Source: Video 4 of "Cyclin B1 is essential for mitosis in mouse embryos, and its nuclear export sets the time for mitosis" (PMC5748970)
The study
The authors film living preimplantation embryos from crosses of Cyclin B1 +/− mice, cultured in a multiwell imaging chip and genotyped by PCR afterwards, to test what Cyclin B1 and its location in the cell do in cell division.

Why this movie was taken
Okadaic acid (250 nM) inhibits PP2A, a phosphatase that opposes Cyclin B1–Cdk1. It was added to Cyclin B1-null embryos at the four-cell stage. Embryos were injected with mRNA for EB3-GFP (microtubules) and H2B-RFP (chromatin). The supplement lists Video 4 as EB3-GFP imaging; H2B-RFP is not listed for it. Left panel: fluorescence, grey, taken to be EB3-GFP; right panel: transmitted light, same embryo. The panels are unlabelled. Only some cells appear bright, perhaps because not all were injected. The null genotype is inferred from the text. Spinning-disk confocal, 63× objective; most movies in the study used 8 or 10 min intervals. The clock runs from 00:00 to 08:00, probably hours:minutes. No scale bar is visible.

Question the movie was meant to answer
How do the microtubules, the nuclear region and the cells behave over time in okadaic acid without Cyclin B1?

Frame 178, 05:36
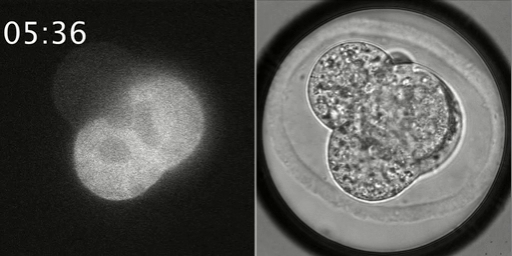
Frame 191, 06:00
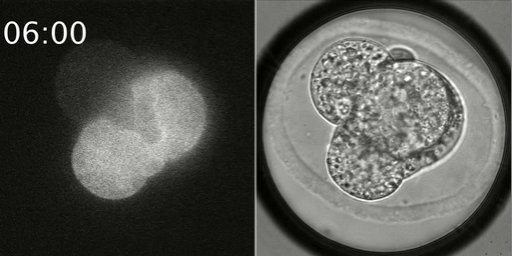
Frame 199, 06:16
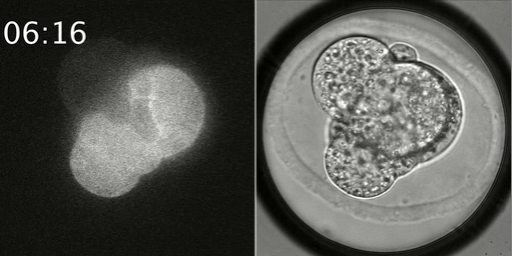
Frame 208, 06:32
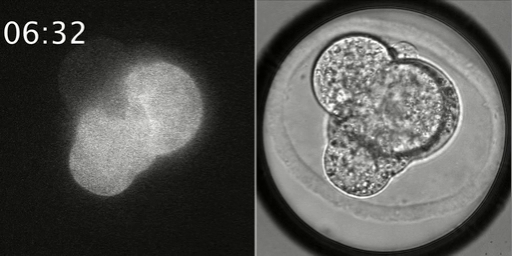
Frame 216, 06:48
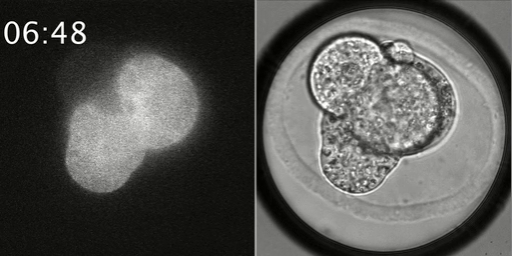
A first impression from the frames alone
Abrupt loss of nuclear exclusion without spindle assembly for two hours. Seen: a rounded area that kept EB3-GFP out for about five hours fills within two intervals (05:36 to 05:52) and stays filled to 08:00, with no spindle, aster or focused array in this plane. Known: human cells lacking cyclin B can break down their nuclear envelope when PP2A-B55 is inactivated (PMC7265243). Inference: kinases without Cyclin B1 can reach the threshold for envelope breakdown here, while bipolar microtubule assembly needs more Cyclin B1-Cdk1 activity or controlled dephosphorylation. Leakage from a rupturing nucleus in a stressed cell would look similar.

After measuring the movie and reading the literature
Nucleus opens but no spindle forms afterwards
In one cell of a mouse embryo taken to lack Cyclin B1 and treated with a phosphatase blocker, the nucleus suddenly stops keeping out a microtubule-tip protein and no spindle is seen in the filmed plane for over two hours, which is what the authors themselves report for this movie.

What cannot be tested comes first. Video 4 has one plane, no chromatin or envelope marker, no untreated partner movie and no kinase inhibitor. Cause and mechanism are therefore open.

What is seen is real. In the one clearly outlined nucleus of this movie (1 of 1, lower bright blastomere), the EB3-GFP nucleus/cytoplasm ratio stays at 0.74-0.81 from 01:36 to 05:28, then reads 0.82, 0.93 and 0.97 at 05:36, 05:44 and 05:52, and 0.98-1.08 to 08:00. The dark area falls from 535 to 4 pixels between 05:36 and 05:44. An independent blob search stays on the nucleus until 05:36 and leaves it at 05:44. Mask area and sharpness do not jump, so a focus change is unlikely.

No spindle, aster or bundle is visible in that cell afterwards. This rests on the images: the contrast metric is 0.07-0.10 (0.14 in one window), but in Video 5 it reads 0.09-0.19 before the loss against 0.19-0.35 with bundles, so the control overlaps. After 07:04 a dark patch as strong as the old nucleus appears about 25-30 pixels away. It lies in the notch between cells and is probably the gap.

In Video 5, 1 of 1 measured nucleus also loses exclusion, between 01:20 and 01:40, but transient bundles follow. So loss repeats in 2 of 2 measured nuclei, and absence of bundles holds in 1 of 2. The upper cell of Video 4 fades by eye but gave no clean measured step, and is not counted.

The best reading is envelope breakdown in okadaic acid without a spindle. The further inference, that a spindle needs more Cyclin B1-Cdk1 than breakdown does, is not supported. The authors' okadaic acid-treated oocytes, not described as null, broke down in 15 of 15, and the movie shown formed no spindle. The drug alone could be responsible. Human cells without B-type cyclins break down the envelope and still build a disorganised spindle (PMC7265243).

The finding is in the source paper. The text says tubulin entered the nuclear region but cells made no attempt to organise a spindle. Fig. S2C shows this embryo with the filled nucleus labelled NEBD, and its legend says no bundles formed. Only the trace and timing are added here. Brief bright lines in the upper cell at 06:08-06:32 are within background and too weak to claim.

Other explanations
1. Rupture or leakage of a stressed nucleus (about 12%). For: no envelope marker; one plane. Against: exclusion does not return at the extrapolated site to 08:00, although tracking is uncertain late; Video 5 has a similar loss followed by scattering of H2B-RFP spots.
2. Nucleus left the focal plane or was displaced (about 8%). For: the embryo moves after about 06:00, and a dark patch appears near the cell junction after 07:04. Against: 535 to 4 px in one interval without gradual shrinkage, no jump in cell mask area or transmitted-light sharpness at 05:44, and the neighbour's dark region stays visible past 06:00.
3. Spindle outside the plane (about 10%, a separate question from 1 and 2). A single plane cannot exclude it. The authors say no attempt was made to organise a spindle.
4. Okadaic acid itself, rather than missing Cyclin B1, prevents the spindle (about 50%; compatible with the best explanation). For: the oocytes in Fig. S2A. Against: oocytes held in arrest are not embryos, and Video 5 forms bundles in the drug.

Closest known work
PMC5748970 (source, opened): the same cell, event and reading. What is left as new: only the ratio trace and the one-interval timing.
PMC7265243 (passages opened): human cells lacking B-type cyclins reach envelope breakdown through parallel PP2A-B55 inactivation. Same: breakdown without cyclin B. Differs: human cells, no okadaic acid, and they do form a (disorganised) spindle, which speaks against a general need for Cyclin B1 to assemble spindle microtubules.
PMC10943098 (not opened, search abstract only): cyclin A/Cdk and PP2A-B55 inhibition in mitotic entry; a lead only.

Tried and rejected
A darkest-pixel search in a fixed box locked on to box edges and was replaced by tracking. The first Video 5 tracking failed and was mislabelled in time; a check replaces it. The upper cell was tested as a second event, but the blob search gave no clean step, so the claim was narrowed to one cell. The contrast metric was tested on Video 5 cytoplasm before loss and overlapped with its weaker bundles, so it is no longer used as main evidence. A focus jump was tested and found unlikely. Six searches found no closer open paper on okadaic acid and spindle failure in mouse embryos; that is not proof there is none.

